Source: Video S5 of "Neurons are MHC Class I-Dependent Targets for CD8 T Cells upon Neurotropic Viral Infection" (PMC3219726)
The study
The authors culture cortical neurons from Lewis rat embryos, infect them with Borna disease virus (BDV, a virus that infects neurons without itself killing them) for 14 days, and add CD8 T cells freshly sorted from the brains of BDV-infected Lewis rats. They image the two cell types together to learn how the T cells interact with the neurons.

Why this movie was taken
It is a close view of brain-isolated CD8 T cells on BDV-infected neurons, made to look at T cell shape over time. T cells are labelled red with PKH-26, a lipophilic membrane dye. Neurons are labelled green with calcein-AM, a dye for living cells. Live confocal microscopy at 37°C, single panel with a grid overlay. The printed clock (bottom left) runs from 0 to about 19 min 19 s over 150 frames, roughly 8 s apart if evenly spaced. Scale bar 10 µm.

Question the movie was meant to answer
What do the shape and surface of a brain-isolated CD8 T cell do over time next to infected neurons, and does anything change in position, length or form?

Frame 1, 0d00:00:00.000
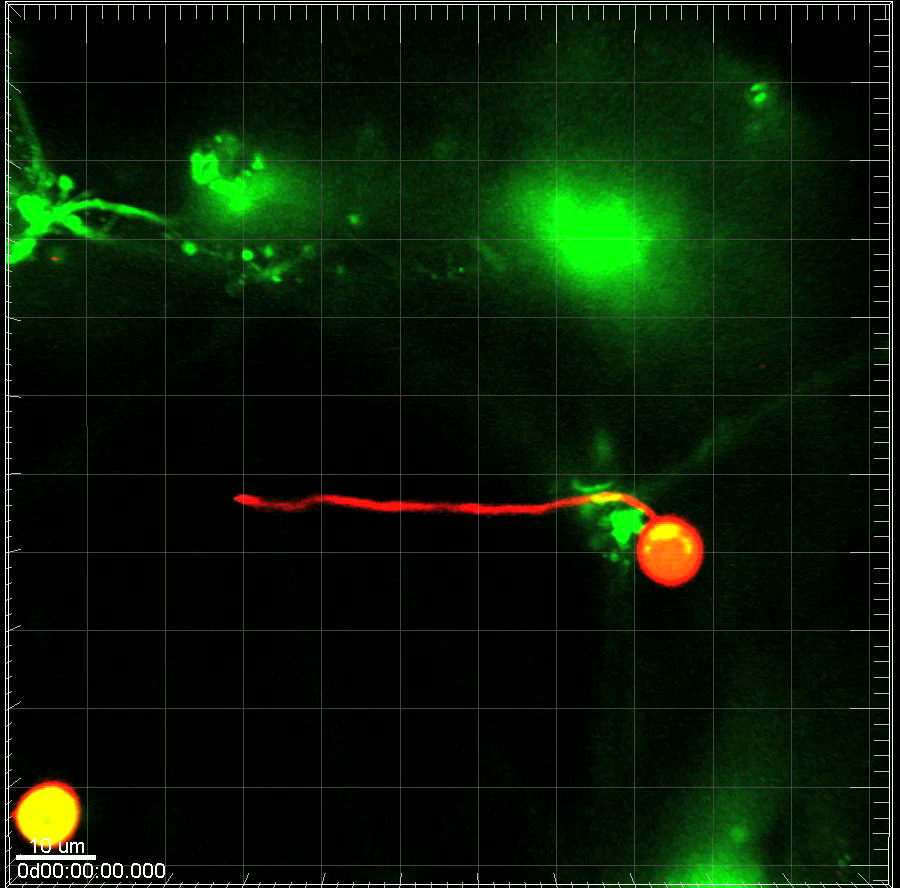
Two living partners meet here: cortical neurons carrying a persistent, non-killing Borna disease virus infection, and CD8 T cells taken from infected rat brain. In Borna disease it is the CD8 response, more than the virus, that damages neurons. A CD8 T cell normally surveys a target by pressing its membrane against it while its receptors sample viral peptides on MHC class I. PKH-26 sits in the T cell's lipid membrane, so even very thin surface extensions show; calcein, trapped by esterases in the cytoplasm, marks intact cells. The experiment asks how the T cell surface behaves beside these neurons.

At the start, one T cell has a rounded body about 9 µm across and no broad leading edge, so it does not look like a crawling cell. Yet it bears a single membrane process about 54 µm long, some six times its own diameter, which runs past calcein-positive neuronal material next to the body and on into a region with little neuronal signal. The process could be an actively extended protrusion or a tether drawn out as the cell moved from an attachment; one frame cannot decide. Overlap with calcein suggests contact but does not prove it. A second T cell is round, without a visible process. Both hold calcein, probably picked up from the culture, but the second holds far more, so the two cells differ in dye loading or retention from the outset.

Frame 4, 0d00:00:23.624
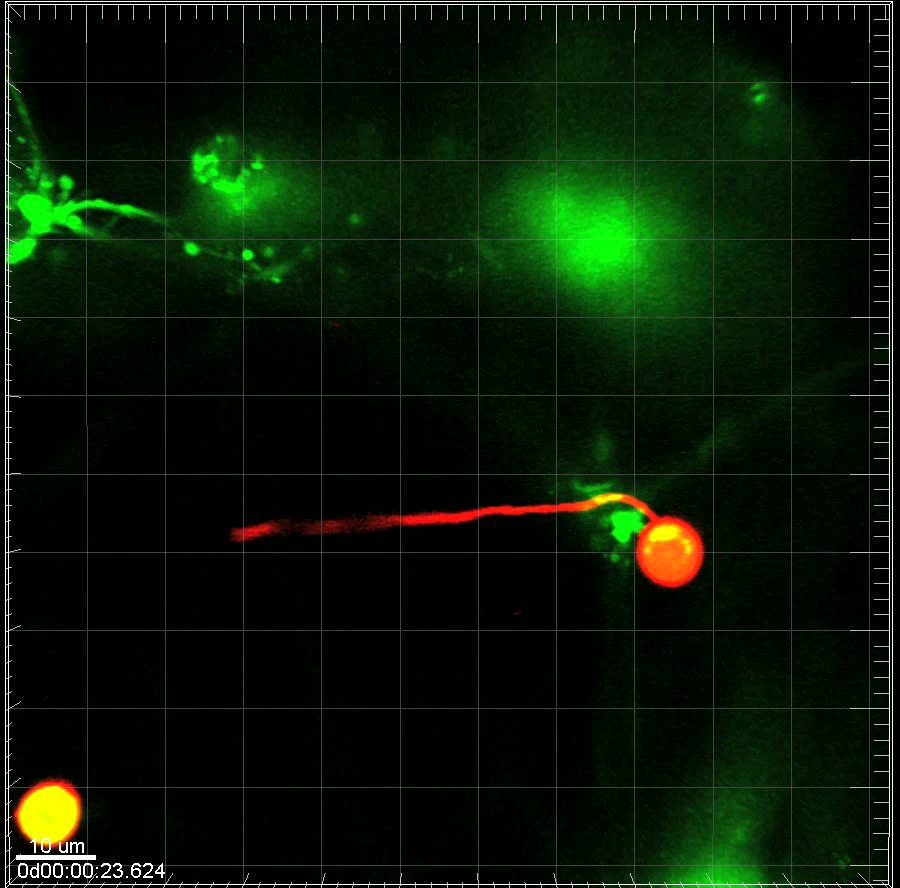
The T cell's long process is flexible and loose at its far end, held only near the cell body. Over about 24 s its tip swings roughly 4 to 5 µm sideways and the kinks along the shaft straighten, while the body and the bend beside the calcein-positive material stay put. That bend therefore acts as a pivot, perhaps because the process adheres to neuronal membrane there, though the tissue could simply be propping it up.

The outer half fades and then partly returns, with its tip about as far out as before, so it most likely dipped out of the focal plane; this is not retraction and regrowth. A tip moving this freely makes a taut tether fixed at its far end less likely. The process probably has a cytoskeletal core that keeps it extended, but thermal motion or fluid flow could produce this sway as well as active searching. The second T cell remains round.

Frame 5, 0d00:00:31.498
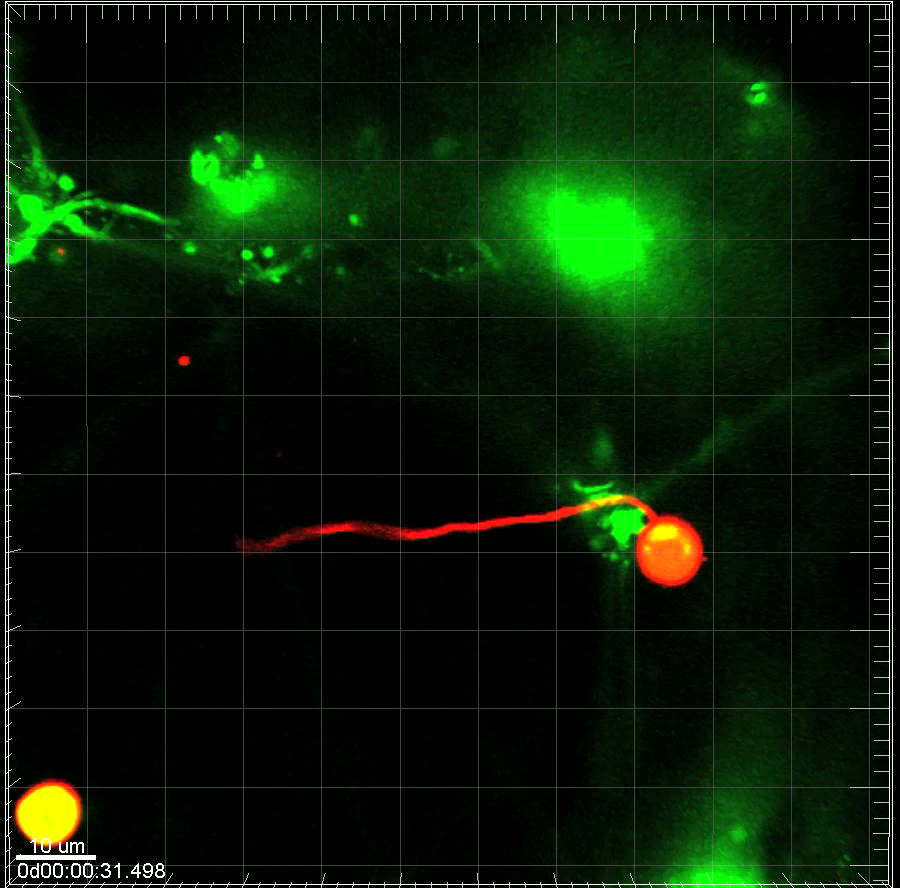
The T cell's process keeps flexing along its whole free length without clearly extending or retracting. In about 8 s, the nearly straight shaft takes on a shallow wave: its middle shifts roughly 2 µm sideways and its tip about 1.5 µm, while its reach barely changes. A tether pulled tight between two attachments would resist such slack, so this further supports a process that is free at its far end. The smooth, broad curves suggest some internal stiffness, probably from cytoskeleton, but bending alone does not show that motors drive it. PKH-positive specks coming and going nearby suggest drifting material, so passive movement remains plausible.

The bend beside the calcein-positive material again holds its place, strengthening its role as a pivot. A tiny PKH-positive nub now appears on the opposite side of the round body; it could be a short surface projection or a passing particle. The neuronal soma looks brighter, but neighbouring neurites sharpen too, so a focus shift is likelier than a physiological response.

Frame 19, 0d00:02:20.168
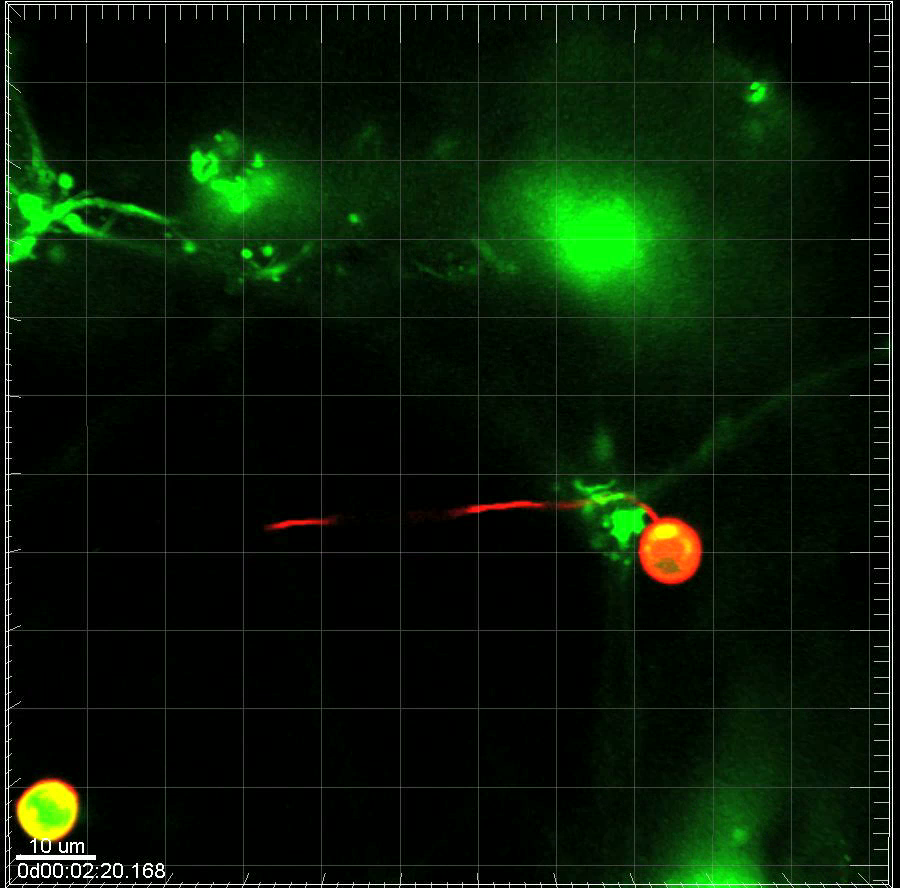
The T cell's process sweeps back and forth about its base while growing slightly shorter, as a semi-flexible, membrane-covered rod held at one end might. The tip swings about 6 µm to one side within roughly 16 s, making some 14 µm of travel since the movie began, and stays there for about 40 s with the shaft nearly straight. It then returns, briefly hooked at the end, and finishes about 2 µm beyond its starting side. This uneven rhythm could reflect cytoskeletal forces at the base, but slow flow or thermal bending of so long a filament would probably look similar.

Along its curve, the process measures about 55 µm early in this interval and 52 µm by 2:04, when almost the whole strand is in focus, so a slow retraction has probably begun. The middle of the shaft now nearly vanishes while the tip stays sharp, so it also arches out of the focal plane, which adds to the loss of reach. Its apparent thinning is different: shortly after 1:03 PKH signal drops in one step in both T cells while calcein holds, which points to a change in imaging rather than lost membrane.

The T cell body stays put and round, and the tiny nub is gone, leaving a passing particle or brief projection possible. Neighbouring neurons keep their calcein, so they show no sign of membrane rupture over these two minutes.

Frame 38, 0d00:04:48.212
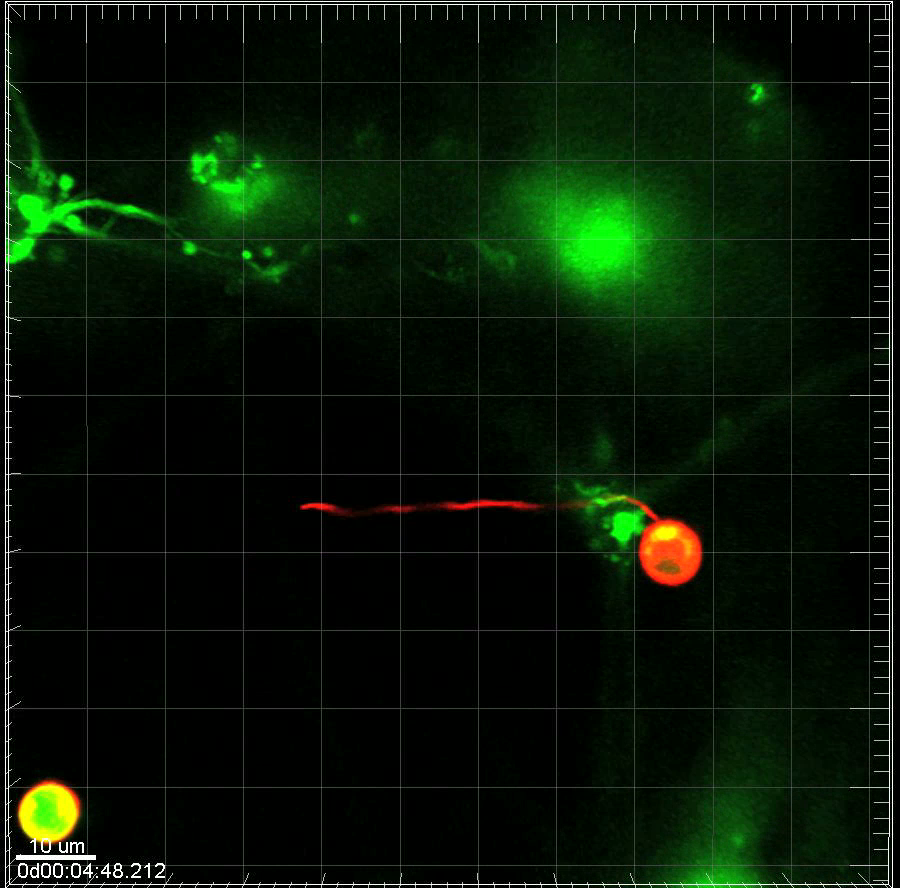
The T cell goes on drawing its long process back slowly, while the process still sways about its base. Its tip ends about 4 µm closer to the body after two and a half minutes, as a gradual drift. Bending out of focus cannot explain this: in views where nearly the whole strand is sharp, its curved length is about 49 µm at 2:44 and 47 µm at 3:45 and 4:33, against 52 µm at 2:04. At about 2 µm/min, loss of cytoskeletal support or membrane tension could reel it in; a snapped tether would recoil much faster.

The tip still swings about 5 to 6 µm sideways within 16 to 24 s, far faster than it shortens, so sway and shortening probably have different causes. The bend beside the calcein-positive material holds, and the body neither crawls nor spreads. Calcein dims gradually in several neuronal structures and in the T cell alike, more like bleaching or focus drift than the abrupt leakage of lysis.

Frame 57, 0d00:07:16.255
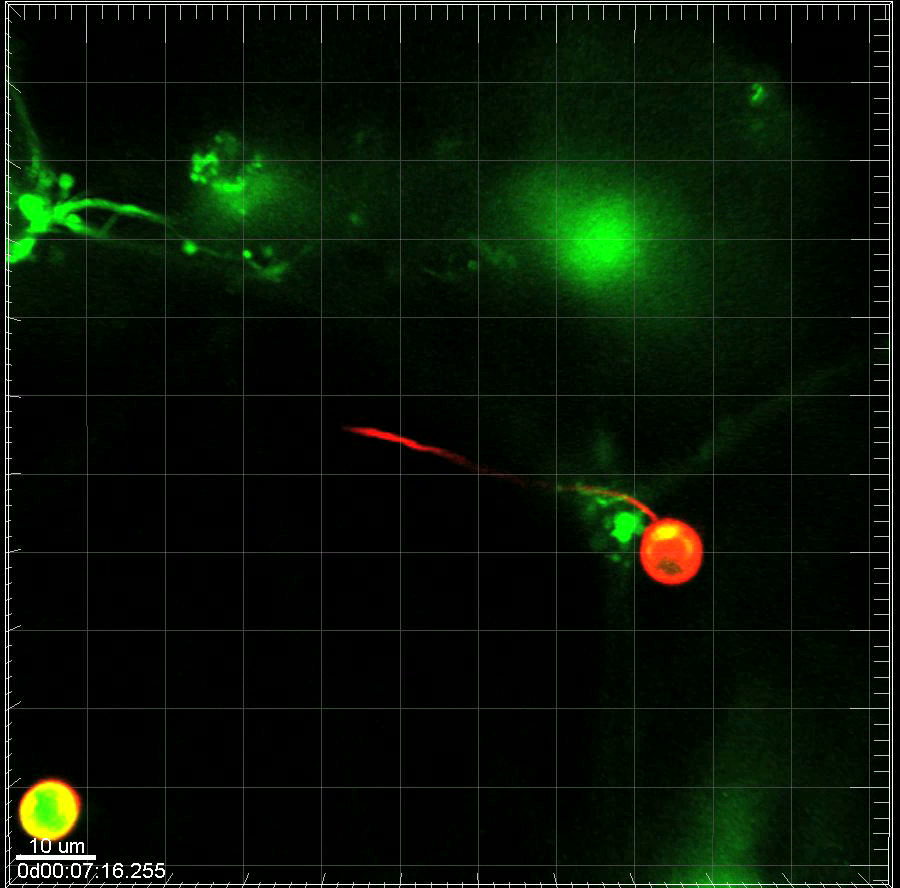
The T cell's process makes a long, sustained sweep while it continues to shorten, and its round body neither crawls nor spreads. After a brief dip the other way, the tip travels about 11 µm over two minutes, mostly in one direction toward the side where the neuronal somata lie, but it touches none of them. The swing of the first minute covered slightly more distance in half the time, so this one stands out for its persistence, not its size. So sustained a swing fits slow flow, or a force or relaxation at the base, better than random thermal jitter; active searching remains possible.

The sharp bend beside the calcein-positive material opens into a gentle curve, and the shaft now flexes several micrometres farther out. The pivot is therefore not a fixed point, which weakens the case for firm adhesion there.

The curved length falls from about 46 to 41 µm, close to 2 µm/min as before. Reach dips sharply around 6:37, when the outer shaft fades, and partly recovers within 16 s, so that dip is tilt laid over the steady shortening. Calcein goes on fading gently in neurons and T cell together, with no sign of lysis.

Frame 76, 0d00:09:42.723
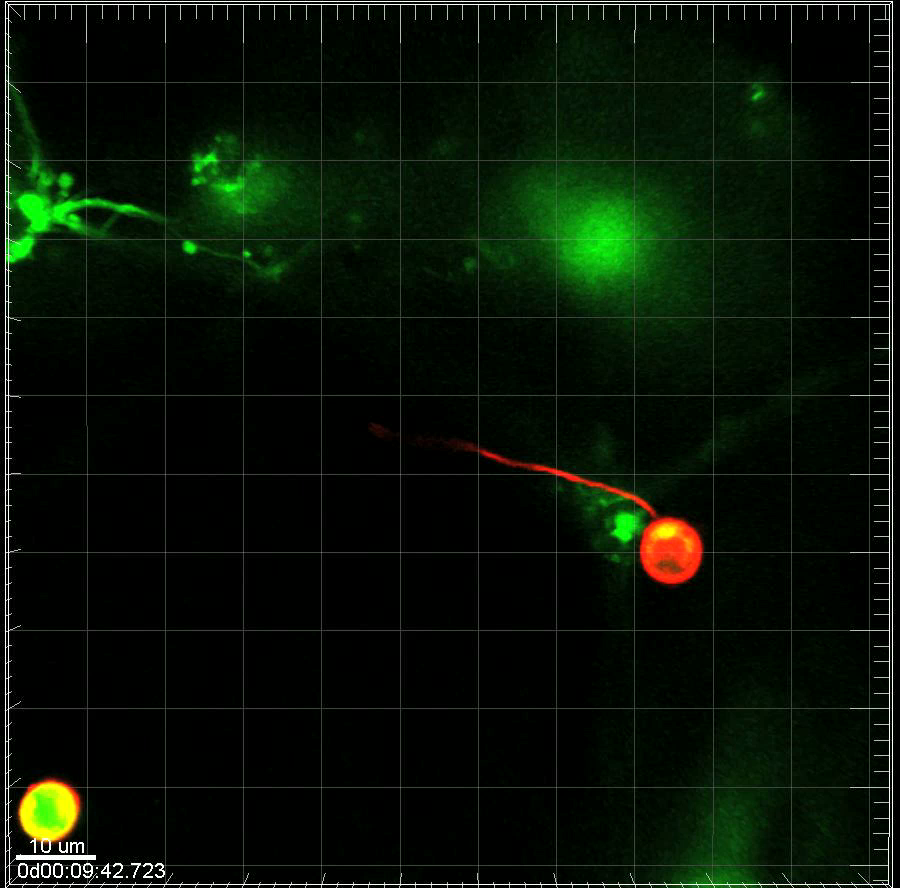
The T cell's process has truly shortened since the start, although most of its rapid length changes in this interval are movement through depth. Between about 7:38 and 8:10 almost the whole shaft lies in focus and only gently curved, yet it measures just 42 µm along its curve, against about 54 µm initially. Bringing the shaft into focus thus does not restore the lost length. Membrane tension or cytoskeletal shrinkage could shorten it, and the movie cannot separate them.

By 8:33 only about 26 µm is visible, ending in a fading tip, but some 9 to 10 µm reappears within 16 s. That would be very fast for regrowth, so the outer part most likely dipped out of plane. Now a faint tip lies beyond a dim stretch, about 38 µm along the curve; this lies near the same slow downward trend, though part of the strand is hidden.

The body stays round and anchored in place, and nearby neurons retain calcein.

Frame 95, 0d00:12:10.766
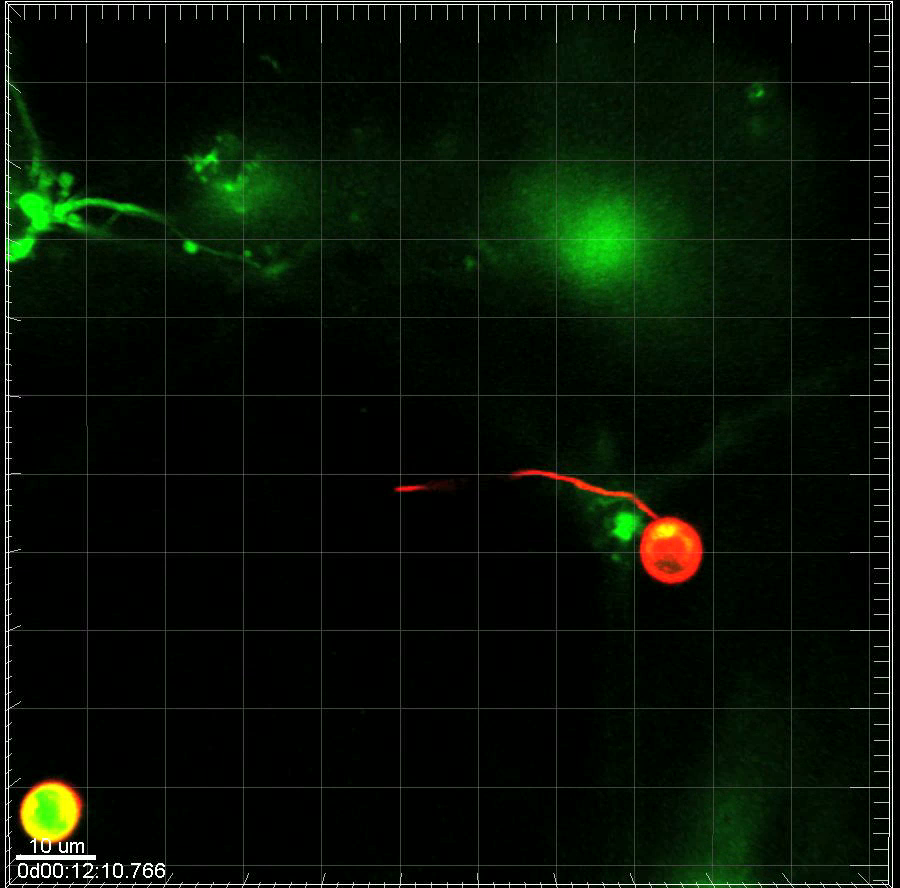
The T cell's process now lies along a visible current in the medium. Between 11:33 and 11:55 a small PKH-positive body, at first a tumbling pair about 3 µm long, travels some 60 µm past the cell, from behind it, alongside the process and on beyond the tip, at roughly 2 to 5 µm/s. A crawling cell could not move like this, and the process points the same way, so flow probably bends it and may help to keep it stretched out. The particle is probably one and the same across these frames, and is debris or a vesicle rather than a cell; it leaves the process unchanged.

The process swings back from its large sweep while bending repeatedly through depth, with its round body still in place. Its tip drifts about 8 µm away from the neuronal somata over two and a half minutes, so it shows no sign of homing on those cells.

By 10:54 only about 15 µm of the shaft is visible, yet some 35 µm is back half a minute later, too fast for plausible regrowth. The present gap of about 7 µm before a sharp tip is therefore probably an arch out of plane, though one frame cannot exclude a break. At 11:25 nearly the whole shaft is in focus, yet it measures only about 36 µm along its curve, down from 42 µm near 8:00, so slow shortening continues. A kink returns beside the calcein-positive material, suggesting intermittent support or contact there. Nearby neurons retain calcein.

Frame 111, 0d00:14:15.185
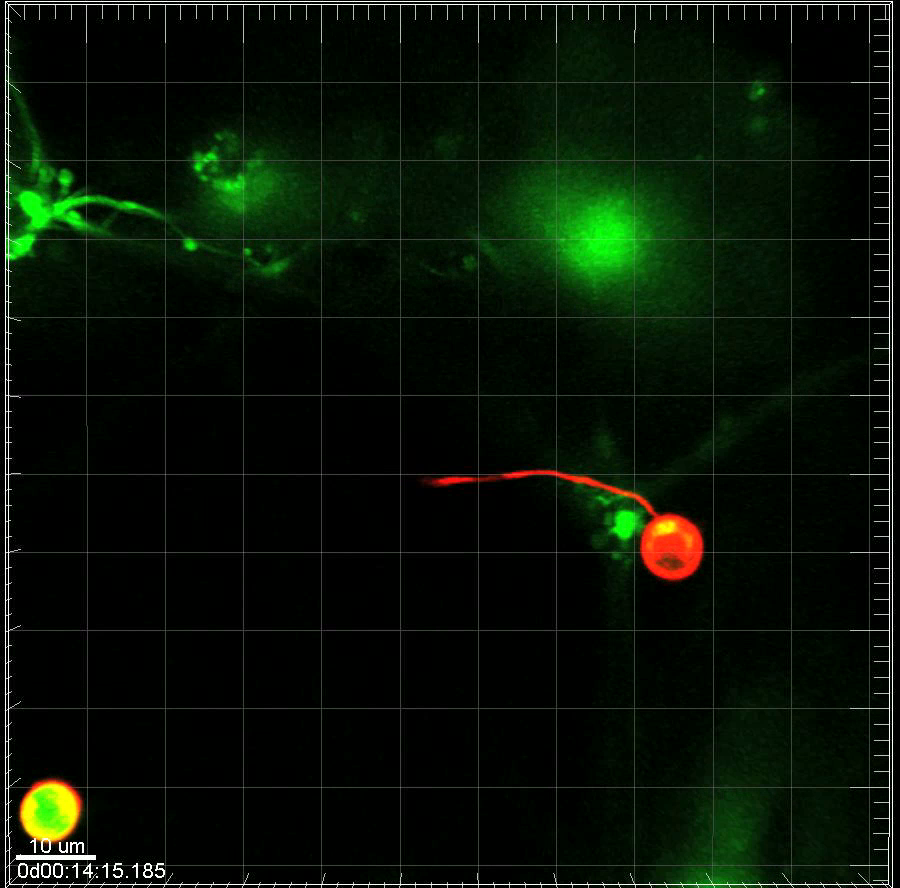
The T cell's process is still one continuous, flexible strand: the gap left open as a possible break was a stretch bent out of the focal plane. Within 24 s the shaft is visible some 8 µm past the near edge of that gap, and at 12:42 it runs unbroken to a tip about 32 µm from the body, the same reach as the isolated tip before; regrowth could hardly rebuild it so exactly. By 12:50 only about 13 µm shows before the shaft fades. It comes back in steps over the next 85 s, so the process is again pitching through depth, with much less sideways sweep than before.

The visible end now lies about 29 µm from the body and the strand measures about 31 µm along its curve, against 34 µm at 12:42. Slow shortening is probably continuing, but this end fades gradually, so its last few micrometres may be tilted away.

The body stays round and in place. Neuronal calcein looks brighter and sharper in several structures at once, more like a focus change than a response, and the neurons show no lysis.

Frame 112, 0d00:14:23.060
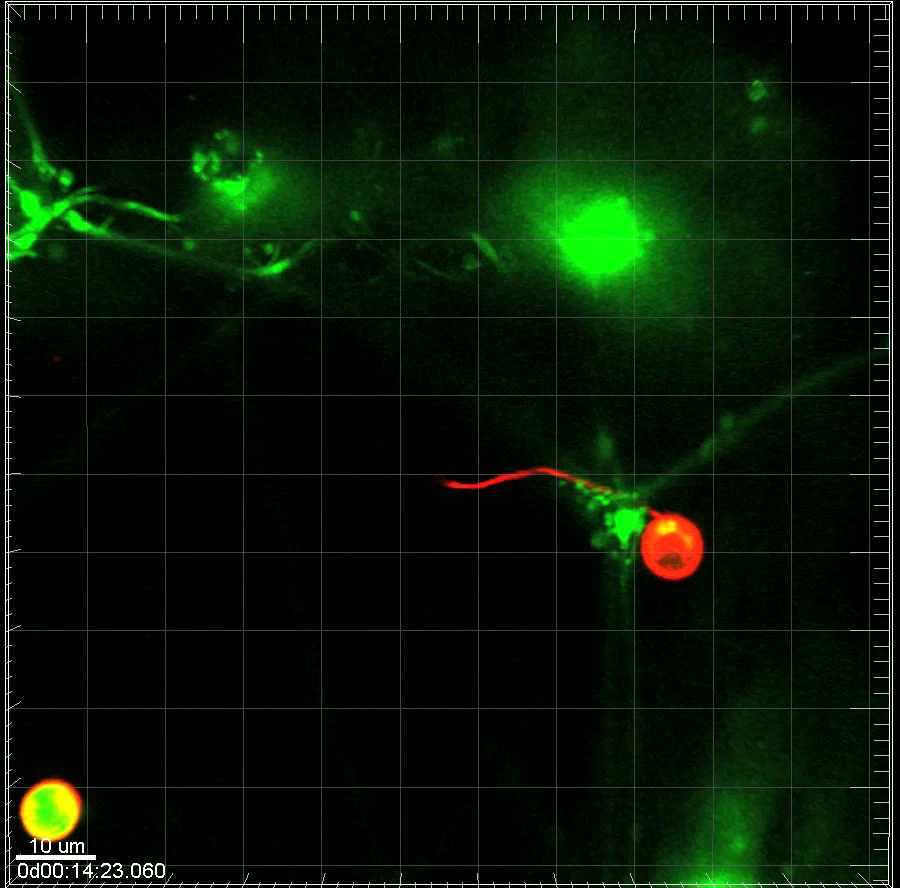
The T cell's process stays one continuous strand and takes on a shallow S-shaped wave, while the round body stays put. Over these 8 s a trough forms near its outer end, displaced by about 1 µm, and the visible end sits some 2 µm closer to the body. That is within the length changes bending through depth has already produced, so it adds no evidence of retraction.

Neurites, granules and the neuronal soma all gain calcein signal together while the base of the process dims, so the focal plane has most likely moved toward the neurites. The calcein-positive material beside the T cell now resolves into beaded clumps where several faint neurites meet. The shaft fades just where this material sharpens, so the two probably lie at slightly different depths there. The process may therefore pass over or under it, and their overlap is weaker evidence for contact than I implied. The neurons keep their calcein, with no sign of lysis.

